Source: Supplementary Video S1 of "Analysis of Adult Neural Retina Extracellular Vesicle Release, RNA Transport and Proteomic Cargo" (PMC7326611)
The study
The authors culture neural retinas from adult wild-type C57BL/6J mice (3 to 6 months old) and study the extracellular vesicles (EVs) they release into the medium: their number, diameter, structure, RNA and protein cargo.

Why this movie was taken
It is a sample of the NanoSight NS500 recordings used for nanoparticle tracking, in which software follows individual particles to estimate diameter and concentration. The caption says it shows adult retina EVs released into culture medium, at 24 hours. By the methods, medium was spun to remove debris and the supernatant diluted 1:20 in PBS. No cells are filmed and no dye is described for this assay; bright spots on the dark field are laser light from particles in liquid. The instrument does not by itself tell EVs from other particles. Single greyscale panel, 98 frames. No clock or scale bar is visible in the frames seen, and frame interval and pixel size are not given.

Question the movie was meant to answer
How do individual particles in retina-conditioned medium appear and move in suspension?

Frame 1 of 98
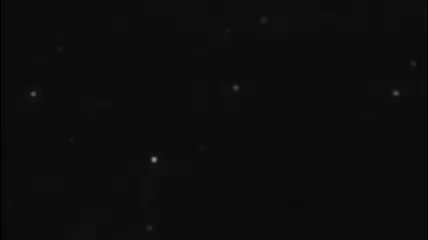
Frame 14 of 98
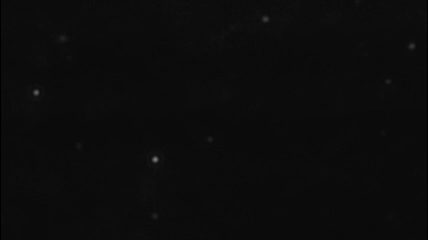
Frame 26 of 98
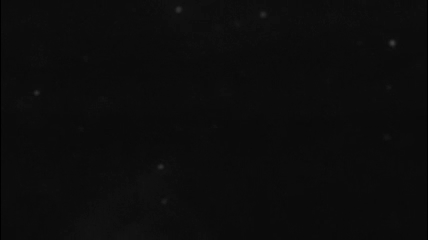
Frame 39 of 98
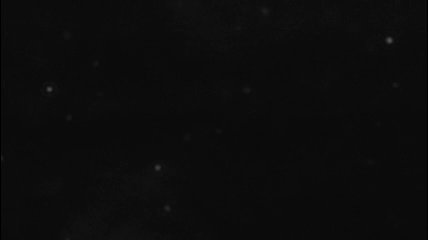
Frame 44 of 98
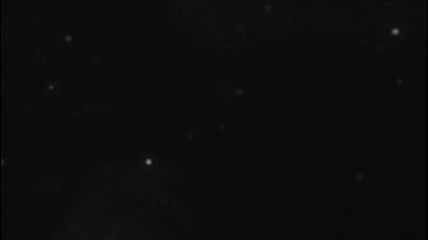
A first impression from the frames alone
A slow rightward creep that accumulates over the movie in several left and central particles but not in their neighbours. Seen: comparing early and late positions by eye, the left particle and the upper-left particle each end about a tenth of the field width farther right, with little net vertical change. The faint particle beside the upper-left one (about 25 to 82), the far-left one (about 34 to 73) and two faint ones below centre (1 to 50 and 56 to 98, if each is a single particle) also end farther right. The brightest particle, the left particle's older neighbour, the later central one and the lower-right particle show little net rightward shift, and the second right-hand one ends farther left. Known: a weak drift is lost in the random steps of short windows and barely affects step-to-step correlations, but grows linearly with time while diffusion grows only as its square root. Inference: this qualifies my notes' view that apparent drifts did not last. Slow convection that differs with depth or region could carry some particles and spare others at nearly the same lateral position. Chance is not excluded, and the far-left track is biased because a particle entering at that edge must move inward.

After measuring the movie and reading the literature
Weak rightward drift; selective creep not shown
Several vesicle-sized particles end up to the right of where they began, most likely through a very slow flow added to random jiggling, but one movie with 17 tracks cannot show whether that flow spares some particles.

The movie shows light scattered by particles from retina-conditioned medium, jiggling in liquid. The first reader noticed several left and central particles ending farther right while neighbours did not, and suggested convection that carries some and spares others. There is no second movie, bead control or depth measurement, so the cause cannot be tested here.

The displacements are real. Tracking gave 17 long tracks. All six named movers shift right, by 49 and 45 pixels for the left and upper-left particles and 26 to 30 for the fainter four; the named non-movers end between 18 pixels left and 1 pixel right of their start. The left particle becomes ambiguous near frame 86 but had already moved 33 pixels, and the far-left one enters at the edge.

Is it more than diffusion? Probably, weakly. Wandering 20 pixels in 98 frames is normal, and no single track is extraordinary (p=0.36). Only 11 of 17 tracks end rightward (sign test p=0.33), and removing the two most influential leaves z=1.7. Yet displacements pooled by size lean right by about 0.2 pixel per frame (z=3.2 weighted, 2.5 unweighted; two-axis p=0.001), in all seven tracking settings (z=1.4 to 3.2).

Is it selective? Not shown, and not excluded. A uniform drift reproduces the number of clear movers (5.95 expected, six seen) and tolerates six leftward tracks (p=0.16). Particle velocities do not persist from first half to second, and mover-comparison contrasts are only 1.3 to 2.25 SD. Against uniformity, velocity falls with starting position from left to right (z=-2.9, permutation p=0.004), and that model fits better. The gradient was found after viewing, shrinks to z=-2.2 without edge tracks and ambiguous frames, and is weak in the second half (z=-0.9). The omnibus test had 43% power for moderate selectivity.

I therefore favour diffusion plus a weak drift (about 70%): shared by the field 40%, stronger at the left 30%; chance is 23%. That flow, rather than stage motion, moves the particles is inference. The reader was right that slow drift can escape step-correlation tests; sparing of particular neighbours is what diffusion on a weak drift would also produce.

The source paper calls the video a sample of Brownian motion; its text passages and Figure 1 give no drift or trajectories. Sample drift on this instrument and software, with causes and automatic correction, is documented in PMC3760643, and PMC8478152 separates drift from convection. What might be new is only the gradient, which one movie cannot establish.

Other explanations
1. Flow varying with place or depth, the first reader's idea (about 30%). For: left third +0.39+/-0.13, middle +0.16+/-0.11, right third -0.08+/-0.15 px/frame; start-x gradient z=-2.9, permutation p=0.004; velocity falls with brightness, rho -0.60 to -0.69. Against: post hoc; four gradients and several correlates tried; z=-2.2 without edge tracks and ambiguous frames, -2.0 (p=0.057) also without the left particle; not reproduced in the second half, z=-0.9; brightness z=-1.8 in weighted regression and neither predictor reaches |z|=2 jointly; spot width, a crude focus proxy, uncorrelated (rho 0.27, p 0.30). The omnibus test had only 43% power for six movers at 0.45 px/frame, 97% at 0.8, so moderate selectivity remains open. A check's third printed power is an integer-rounding slip, superseded by a check.

2. Chance, no drift (about 23%). For: largest single |z| of 34 track-axes expected with p=0.36; sign test p=0.33; particles and direction chosen after viewing. Against: two-axis p=0.001.

3. Linking errors and edge bias as sole cause (about 4%); they contribute. With the left track cut at f82 and the left-edge track removed, z stays 2.5.

4. Stage or camera drift (under 5%, inside the shared-drift share): no matching haze shift, but a weak test.

5. A particle-specific biological property (under 2%): no persistence of velocity.

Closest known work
Nearest: PMC3760643 (passages opened). EV protocol covering the NS500 and NTA 2.3; describes sample drift, gives air bubbles, loose or worn tubing and pump contact as causes, and an Auto Drift Correction option. Same: instrument, software version, kind of motion. Differs: no drift rate or particle comparison in the passages read.

PMC8478152 (opened): defines drift as bulk in-plane movement subtracted in NTA, and finds laser-induced convection along z. Differs: custom instrument, ethanol solutions; its convection is out of plane.

PMC3280380, PMC7699299, PMC5675884 (opened for drift terms): no drift passage.

Left as new: only a possible left-to-right gradient in drift, not established.

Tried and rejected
A low-threshold tracker linked compression noise and border stripes; discarded. Frame jitter shared by particles: none. MSD per lag rises only from about 5.2 to 6-7 px2/frame, so no strong directed motion. No support found for velocity persistence between halves, y-position dependence, step-size dependence or spot-width dependence. A y-gradient and gradients in dy were null. Positive control: injected 0.5 px/frame is found in 100% of simulations at |z|>3.3, 0.23 in 55%, none in 0.1%. My earlier reading that a uniform drift suffices was narrowed after the start-position model fitted better. Literature searches gave no report of selective creep.

